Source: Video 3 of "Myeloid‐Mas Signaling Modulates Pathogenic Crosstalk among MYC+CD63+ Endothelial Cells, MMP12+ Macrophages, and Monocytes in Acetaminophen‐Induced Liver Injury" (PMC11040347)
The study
The authors give mice an overdose of acetaminophen (APAP, 300 mg/kg as the standard dose) and study the cells of the injured liver, asking what Mas, a G protein-coupled receptor encoded by Mas1, does in different cell types.

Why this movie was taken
It compares living, anaesthetised mice after APAP. Left volume: Mas1f/f (floxed control). Right volume: LysMcre Mas1f/f (Mas1 deleted in myeloid cells). Dyes and antibodies were injected into the tail vein: WGA (blue) marks vessels, Ly6C (red) monocytes, Ly6G (green) neutrophils. The exposed liver was filmed by DAOSLIMIT, a scanning light-field microscope; each view is a 3D rendering, with a field of about 200 × 200 × 15 µm. Plots at far left trace the number of Ly6C monocytes (top) and Ly6G neutrophils (bottom) over time for both genotypes. The printed clock runs from 24:00:00 to 24:30:00 (hours after APAP); play speed ×320. Scale bar 50 µm.

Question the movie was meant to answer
Does deleting Mas1 in myeloid cells change the number or behaviour of monocytes and neutrophils in the liver after APAP?

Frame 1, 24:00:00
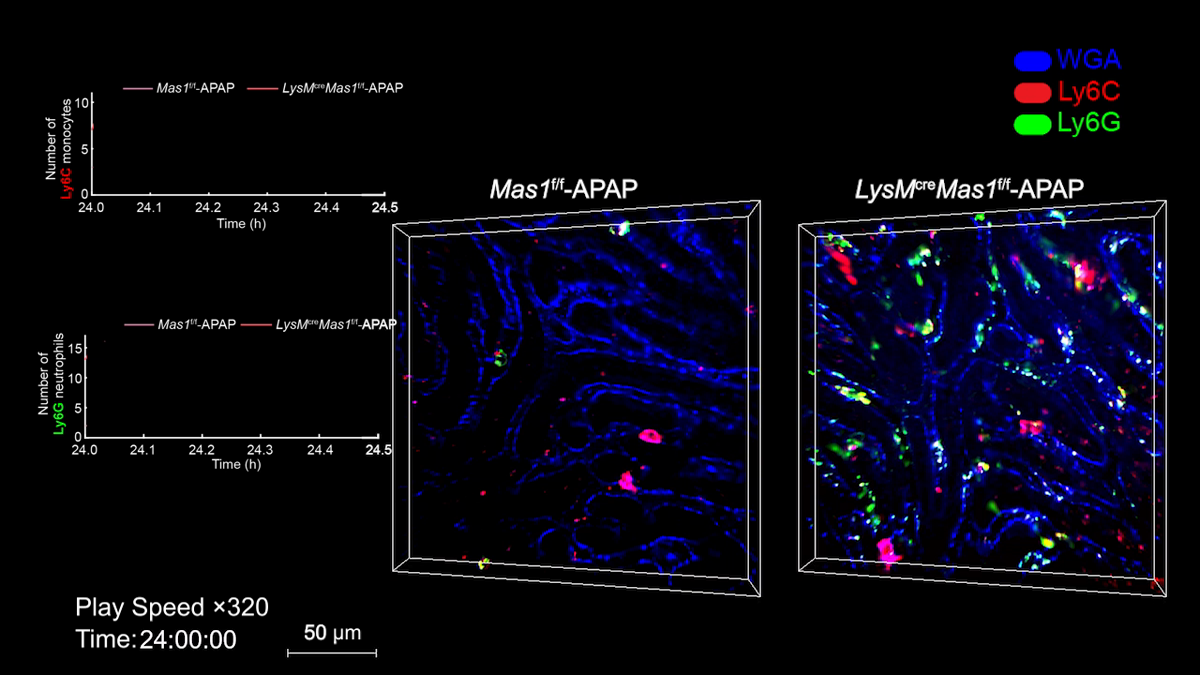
The liver's sinusoids, narrow capillaries lined by fenestrated endothelium, carry blood between plates of hepatocytes. Here injected WGA binds sugars on the vessel lining, outlining each sinusoid as a pair of walls, while the hepatocytes remain unlabelled between them. Hepatocytes convert excess APAP to NAPQI, which depletes glutathione and damages mitochondria. In this model, dying cells are known to release signals that draw in neutrophils, then monocytes that help clear debris and support repair. LysM-Cre removes Mas1 from neutrophils, monocytes and macrophages, including Kupffer cells, so the comparison probes how myeloid Mas shapes this response, though not which of these cells is responsible.

At 24 hours the two livers already differ. The control holds two large Ly6C cells, a few Ly6G cells and mostly continuous sinusoid walls. The knockout holds many Ly6G cells and fragments, often along sinusoids, plus several large Ly6C-positive cells or clusters, and its WGA outline is more broken and punctate. This suggests heavier inflammation and perhaps endothelial damage. Some Ly6G bodies also carry Ly6C, which neutrophils can express at lower levels; triple-labelled specks may be neutrophils binding WGA, or debris. Whether the excess reflects more recruitment, longer retention or poorer clearance cannot be told from one moment in one field per genotype.

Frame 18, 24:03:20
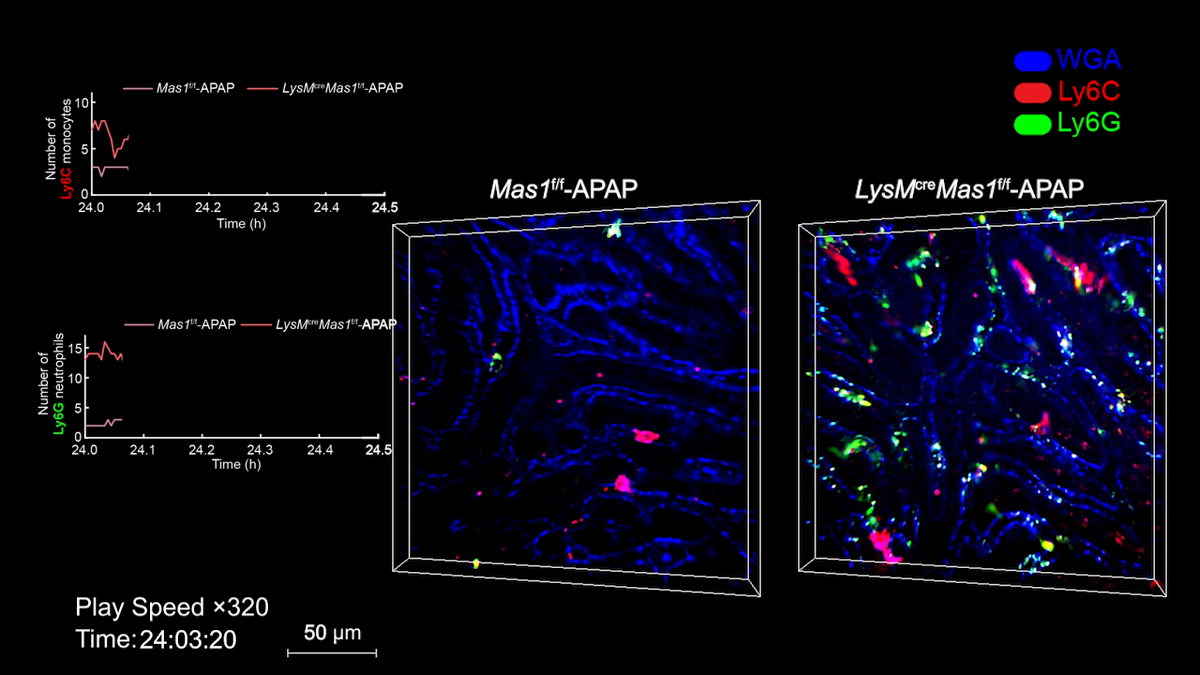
The knockout liver keeps its larger neutrophil load without net gain over these 200 seconds, while its Ly6C cells come and go. Its Ly6G count stays near 13–16 against 2–3 in the control, and many Ly6G bodies hold their places along the sinusoids, so retention probably contributes to the excess, although balanced arrival and loss could also keep the count steady.

One knockout Ly6C cell advances along an upper sinusoid. At first only its tip shows behind an elongated Ly6G body; its visible area then grows about sevenfold while its front moves about 19 µm, near 6 µm/min, until it overlies that body. It is probably a monocyte crawling into the imaged depth and past or over a neutrophil. Another Ly6C cell in mid-field shrinks to fragments within two minutes, then a Ly6C body re-forms at the same site. The count dips from about 8 to 4, then recovers to about 6. Such changes fit monocytes moving through the thin imaged volume, rather than cell death or proliferation.

The control's two large Ly6C cells stay put, changing only their outlines, probably adherent and probing the wall. One control neutrophil gathers its ring of surface Ly6G into a brighter cap at one side, suggesting shape change or antibody clustering.

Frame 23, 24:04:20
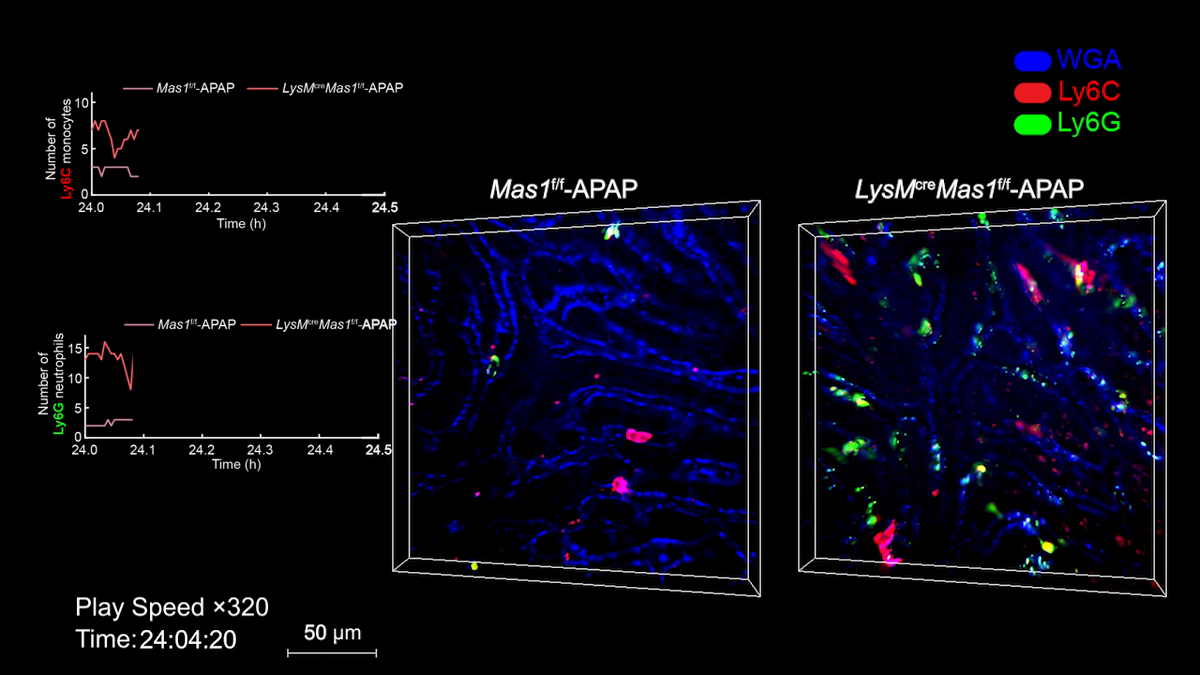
The knockout liver's large Ly6C cells remain attached but keep reshaping, while its neutrophils mostly stay where they were. The big Ly6C cell at the lower edge draws its bent body into a narrower, upright form, as expected of a monocyte probing or crawling along a sinusoid. The mid-field Ly6C cell contracts, spreads again, then fades to a faint patch, perhaps because it is leaving the thin imaged volume.

The plotted knockout Ly6G count falls from about 13 to 8 and springs back, yet the main Ly6G bodies persist throughout, so this is probably a counting fluctuation rather than neutrophil departure. WGA and many mixed specks dim together across the knockout in the last step, which suggests a focus or depth shift, not sudden endothelial loss; it also weakens the case for reading the broken WGA outline as damage.

The control's two large Ly6C cells stay in place, the upper becoming smoother and more compact.

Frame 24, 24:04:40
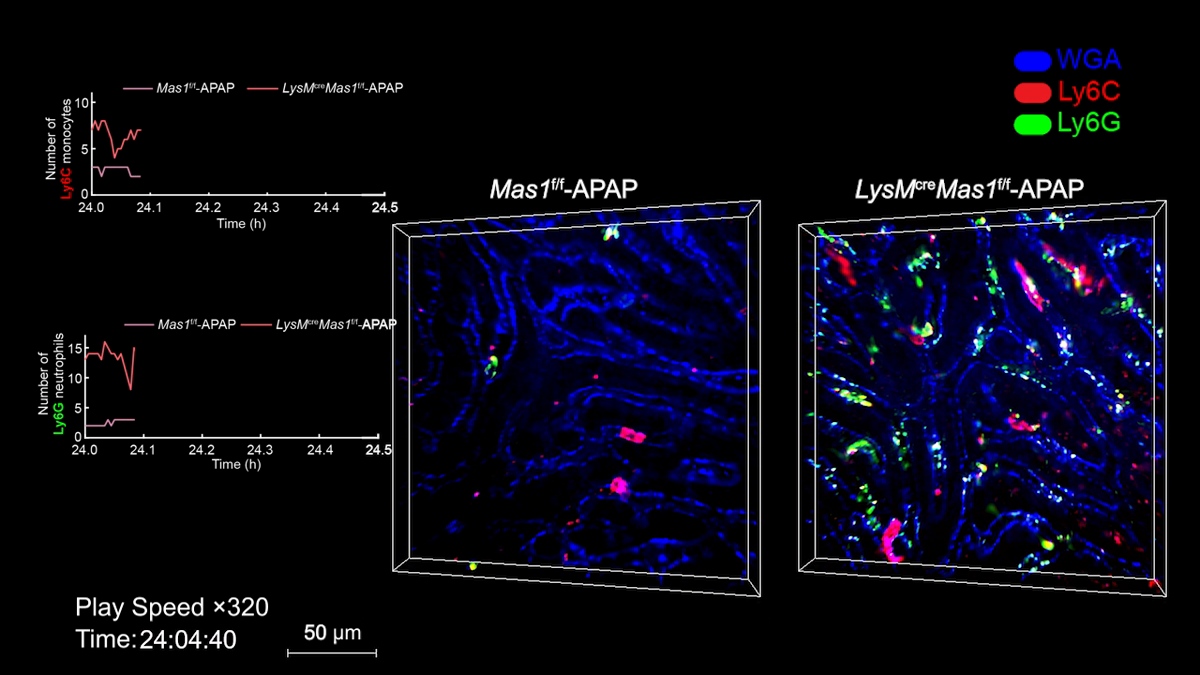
The knockout liver's sinusoids prove largely intact: their paired WGA-lined walls return together within 20 seconds, too fast and too widespread for vessel repair. This supports the earlier focus or depth shift. My first reading of the broken WGA outline as possible endothelial damage now looks weak, although fine injury to the endothelium would not show here.

The neutrophils stayed through the dim spell, since the main Ly6G bodies reappear in the same places and the plotted count recovers from about 8 to 15. The mid-field Ly6C cell also returns, as a sharp crescent where the faint patch lay, so it had probably never left the vessel. The lower Ly6C cell now curves into a hook, consistent with bending along a wall.

Many mixed specks are beaded along the sinusoid walls and, at roughly 2–3 µm, are too small to be whole neutrophils. They may be neutrophil fragments, or antibody held or taken up by endothelium or Kupffer cells. The control's cells barely change.

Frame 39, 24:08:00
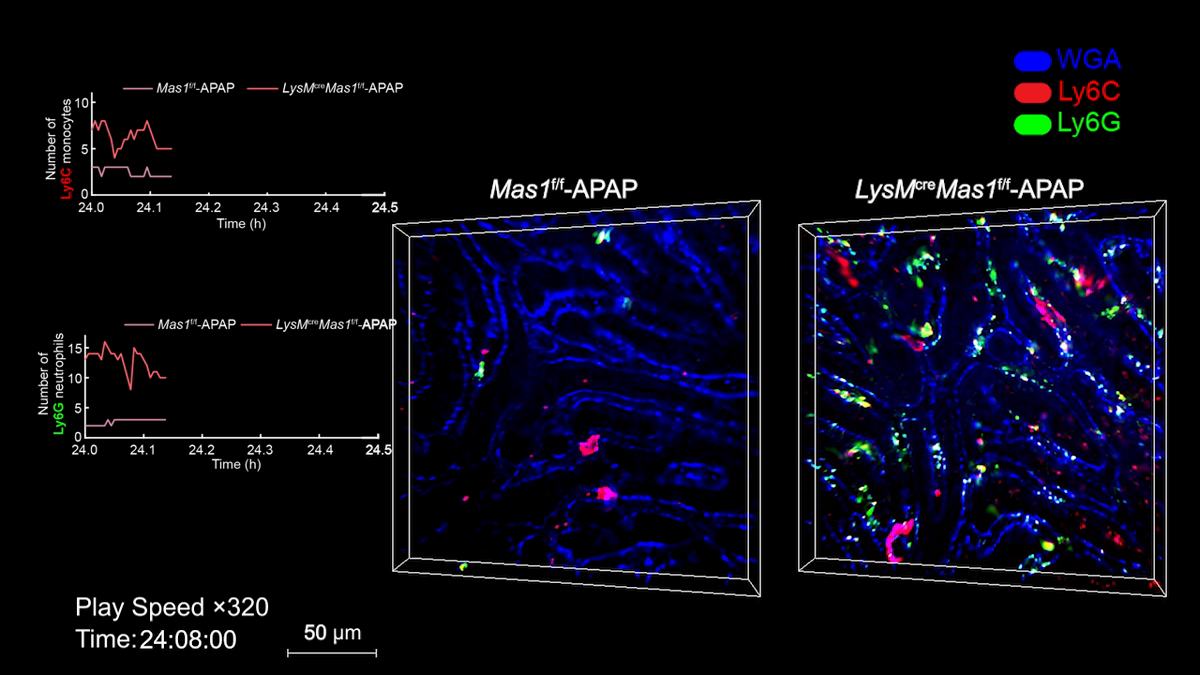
Monocytes in both livers now crawl, rather than only probing in place. The control's upper Ly6C cell travels about 20 µm in 200 seconds after allowing for tissue drift, roughly 6 µm/min, changing from elongated to lobed and then upright as it goes, while its lower neighbour stays anchored. In the knockout, the elongated upper Ly6C cell slides about 16 µm along its long axis, leaving Ly6G signal behind its rear, and the hooked cell near the lower edge reshapes. The mid-field Ly6C crescent crawls up its sinusoid, covering roughly 15 µm within a minute, and fades as it goes, so it probably slips below the imaged depth rather than detaching; mixed Ly6C/Ly6G crumbs stay where it had been. This slow, shape-changing travel fits integrin-dependent crawling on endothelium; patrolling monocytes elsewhere move at about 9–17 µm/min in small vessels (PMC5742122). Monocytes therefore seem able to crawl without Mas, though few cells show it.

The knockout's Ly6C count drops from about 8 to 5 and its Ly6G count from 15 to 10, still over three times the control's 3. Yet most Ly6G bodies persist, and an elongated one brightens beside the upper Ly6C cluster. In the control, a faint Ly6G/WGA body begins to show at an upper sinusoid, and the older sinusoidal neutrophil narrows into a strand without moving away.

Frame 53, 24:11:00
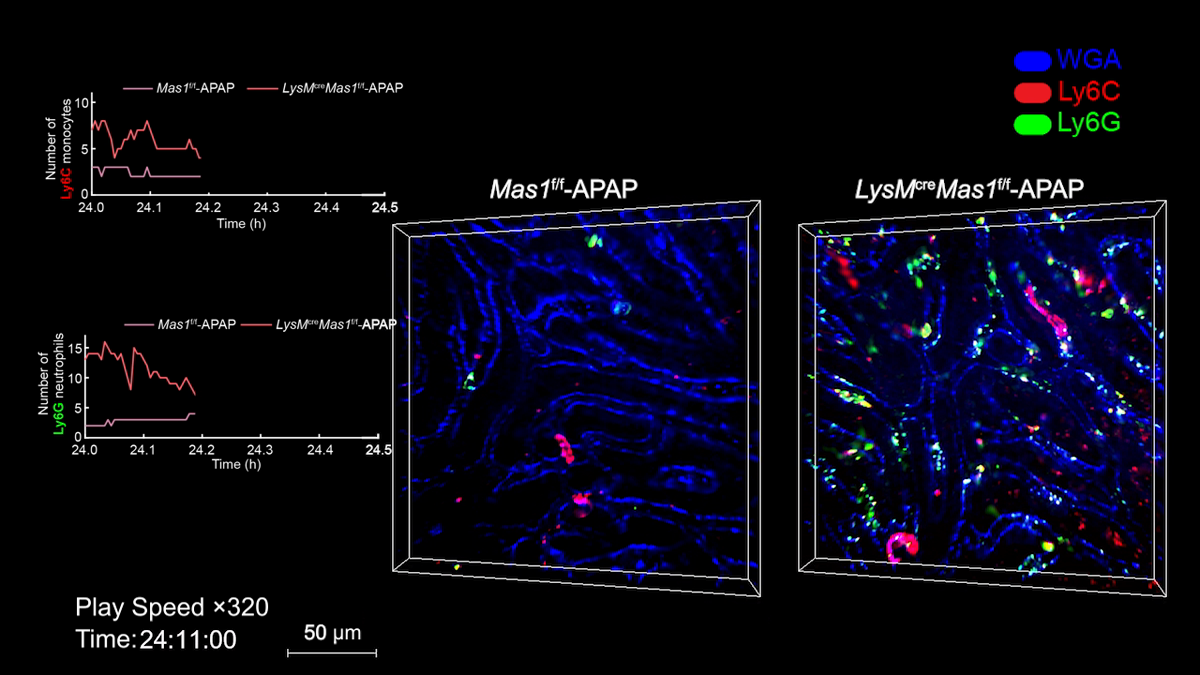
Both control monocytes are now crawling, so the lower one that I called anchored had only paused. After allowing for tissue drift, it shifts about 9 µm, mostly within one minute, then stops again. Its upper neighbour covers a similar distance more steadily, at roughly 3 µm/min or half its earlier pace, and stretches from a lobed body into a slender one. This stop-and-go movement probably reflects integrin adhesions forming and releasing against the sinusoid wall.

In the knockout, the elongated Ly6C cell extends one tip while the rest stays put, and the hooked cell curls into an almost closed ring, perhaps following the vessel's curved wall or wrapping around something unlabelled.

The control is gaining a neutrophil. The faint Ly6G/WGA body at its upper sinusoid persists, brightens and takes on a ring outline, and the control count steps from 3 to 4 as it does so. Because it brightens gradually in one place, it is probably rising from deeper in the vessel or slowly gaining label, not being caught suddenly from flow. The knockout Ly6G count slips from 10 to about 8, although most of its large Ly6G bodies persist, so dimming or signal splitting near the counting threshold may explain much of that fall.

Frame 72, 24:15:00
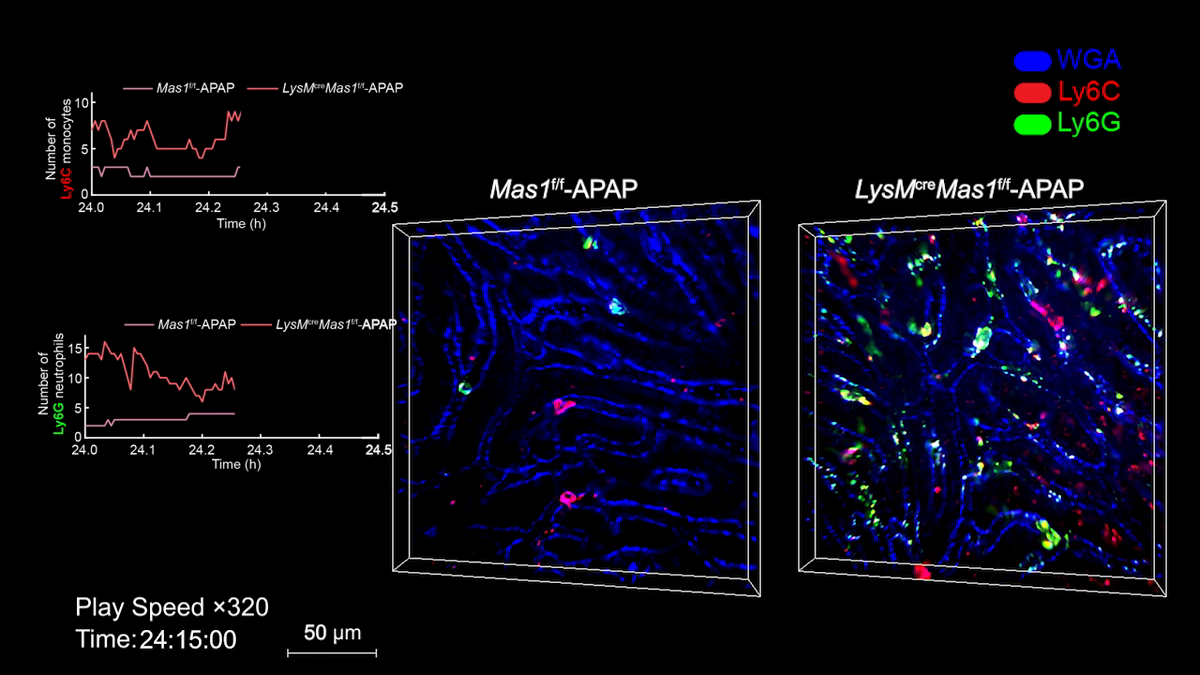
Fresh neutrophils arrive in the knockout liver, so continuing arrival, not only retention, now helps explain its excess. At 24:12:40 a rounded Ly6G/WGA-positive cell appears whole inside a curved lower sinusoid; 20 seconds later it is gone from there and a Ly6G cell lies about 12 µm along the same vessel, pressed against a small resident Ly6G body, where it stays and elongates. This is probably one neutrophil carried or rolling in, then arresting. Another, also WGA-positive, appears whole at a mid-field sinusoid about 24:14:00 and holds through 24:15:00. Such sudden entry fits capture from blood, though movement up from deeper tissue is possible. The plotted Ly6G count falls to about 6 at 24:12:00, then rises to near 11 and ends near 9, broadly in step with these arrivals.

The knockout's curled Ly6C cell uncurls and crawls out over the lower edge, which favours it following a vessel. The elongated one pulls in its rear and shortens. Ly6C counts double from 4 to about 8, with one new cell at the upper edge.

In the control, the upper monocyte crawls about 25 µm, regaining roughly 6 µm/min and turning a corner, while its lower neighbour shifts little and rounds up. The newer Ly6G/WGA body brightens to full cell size, and the strand-like neutrophil rounds up without leaving.

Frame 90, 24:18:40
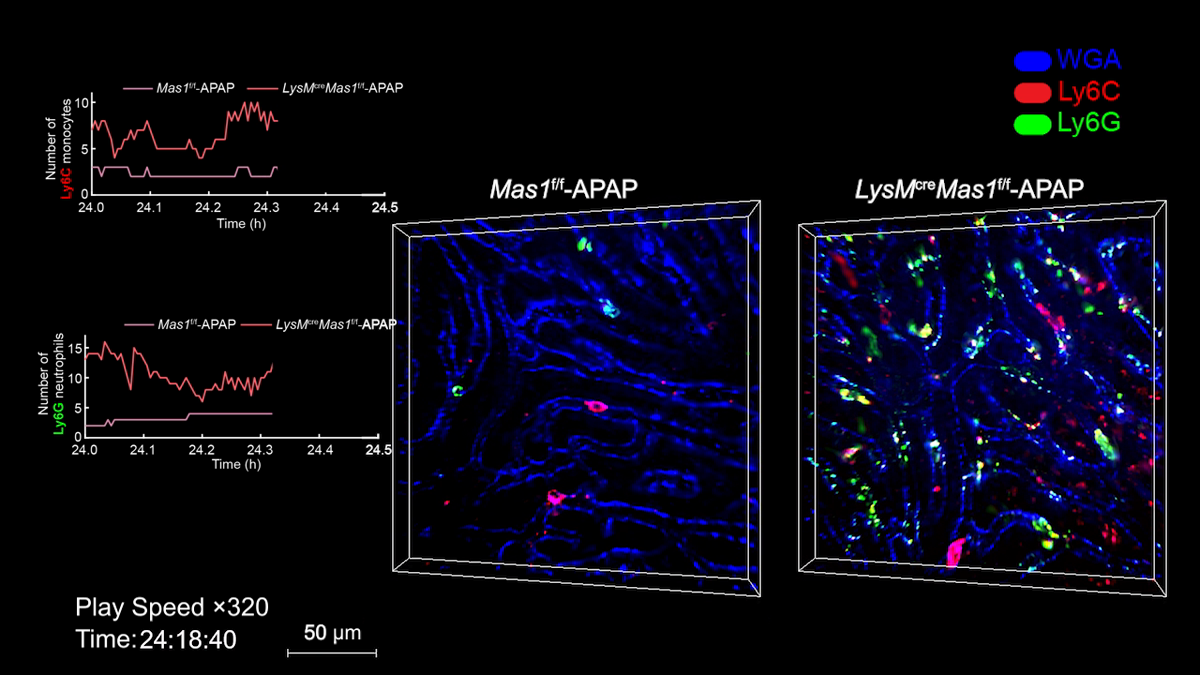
Neutrophils in the knockout liver are turning over as well as accumulating. From about 24:15:40 the mid-field WGA-positive neutrophil crawls out of its site, squeezing round a junction into the next sinusoid and covering about 14 µm in 80 seconds, near 11 µm/min. It is still whole at 24:17:00 and gone at the next time point. In that same 20-second step, a Ly6G/WGA-positive cell of similar size appears whole in a sinusoid about 70 µm farther on. These may be one neutrophil that let go, was carried downstream and was caught again, rather than one loss and one independent arrival; the vessel between them is not fully traceable, so this remains probable at best. The captured cell then holds its place and slowly lengthens, while the neutrophil in the lower field contracts. The plotted Ly6G count rises from about 9 to 11 against a steady 4 in the control, more than these events explain.

The knockout monocyte at the lower edge slides along it, then turns upright into the field, covering roughly 22 µm at 6 µm/min. The control's upper monocyte, now tapered, keeps the same pace after allowing for drift, while its lower neighbour mainly reshapes. Myeloid Mas loss therefore does not visibly stop crawling, although too few cells can be followed to compare speeds.

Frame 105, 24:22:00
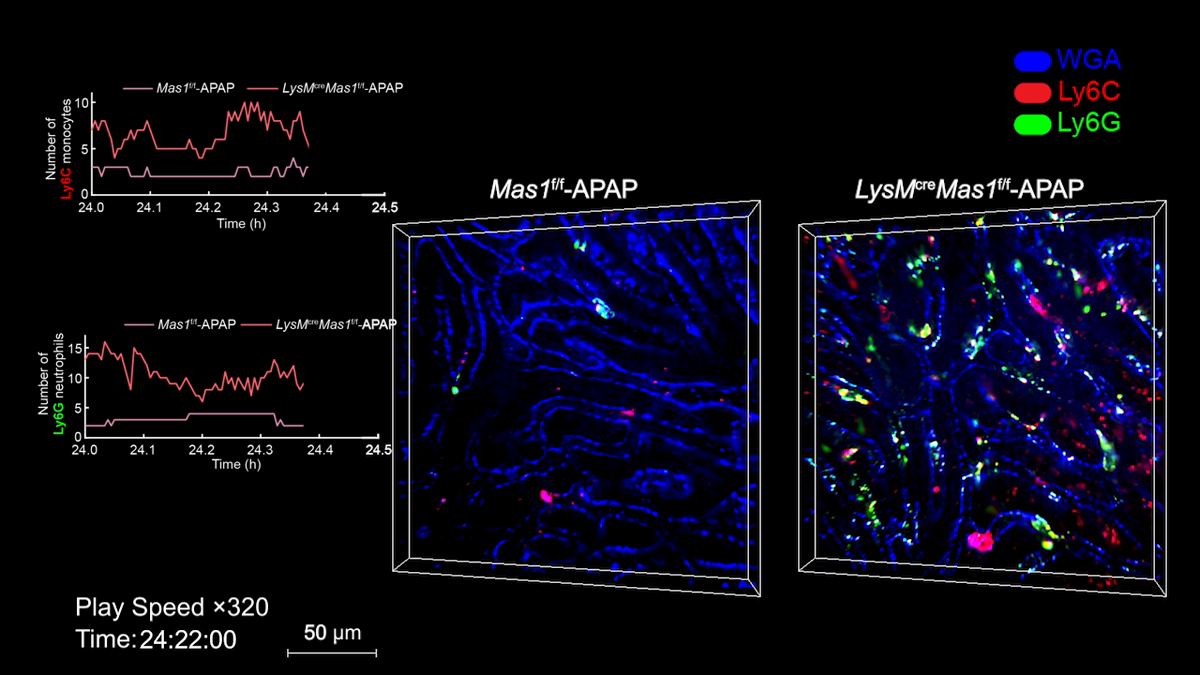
Monocytes also pass through the control liver too fast to follow. At 24:20:40 a large cell positive for Ly6C and WGA, about 12 µm long, sits in line with a vessel beside the neutrophil-bearing sinusoid; it is absent 20 seconds before and after. It was probably carried by blood or paused only briefly. The plotted control Ly6C count touches 4 at that moment, so it counts this cell.

The control's upper monocyte probably crawls out of the imaged depth. After following its sinusoid at its earlier pace, its Ly6C signal splits from about 24:20:20 and shrinks within two minutes to a small spot farther along. A cell slipping deeper, leaving only its edge in the thin volume, explains this best; fragmentation or stretching into a thin process is possible. Its lower neighbour stays and compacts.

The control's Ly6G count halves from 4 to 2, yet its Ly6G bodies remain, one contracting from a ring to a dot, so this is probably threshold loss rather than neutrophil exit.

In the knockout, the lower-edge monocyte advances about 15 µm, bends, then rounds up, while the recently arrived WGA-positive neutrophil keeps its rear in place and stretches its front along the vessel. Ly6G ends near 9 after peaking near 13; a few faint patches fade, but most large bodies persist.

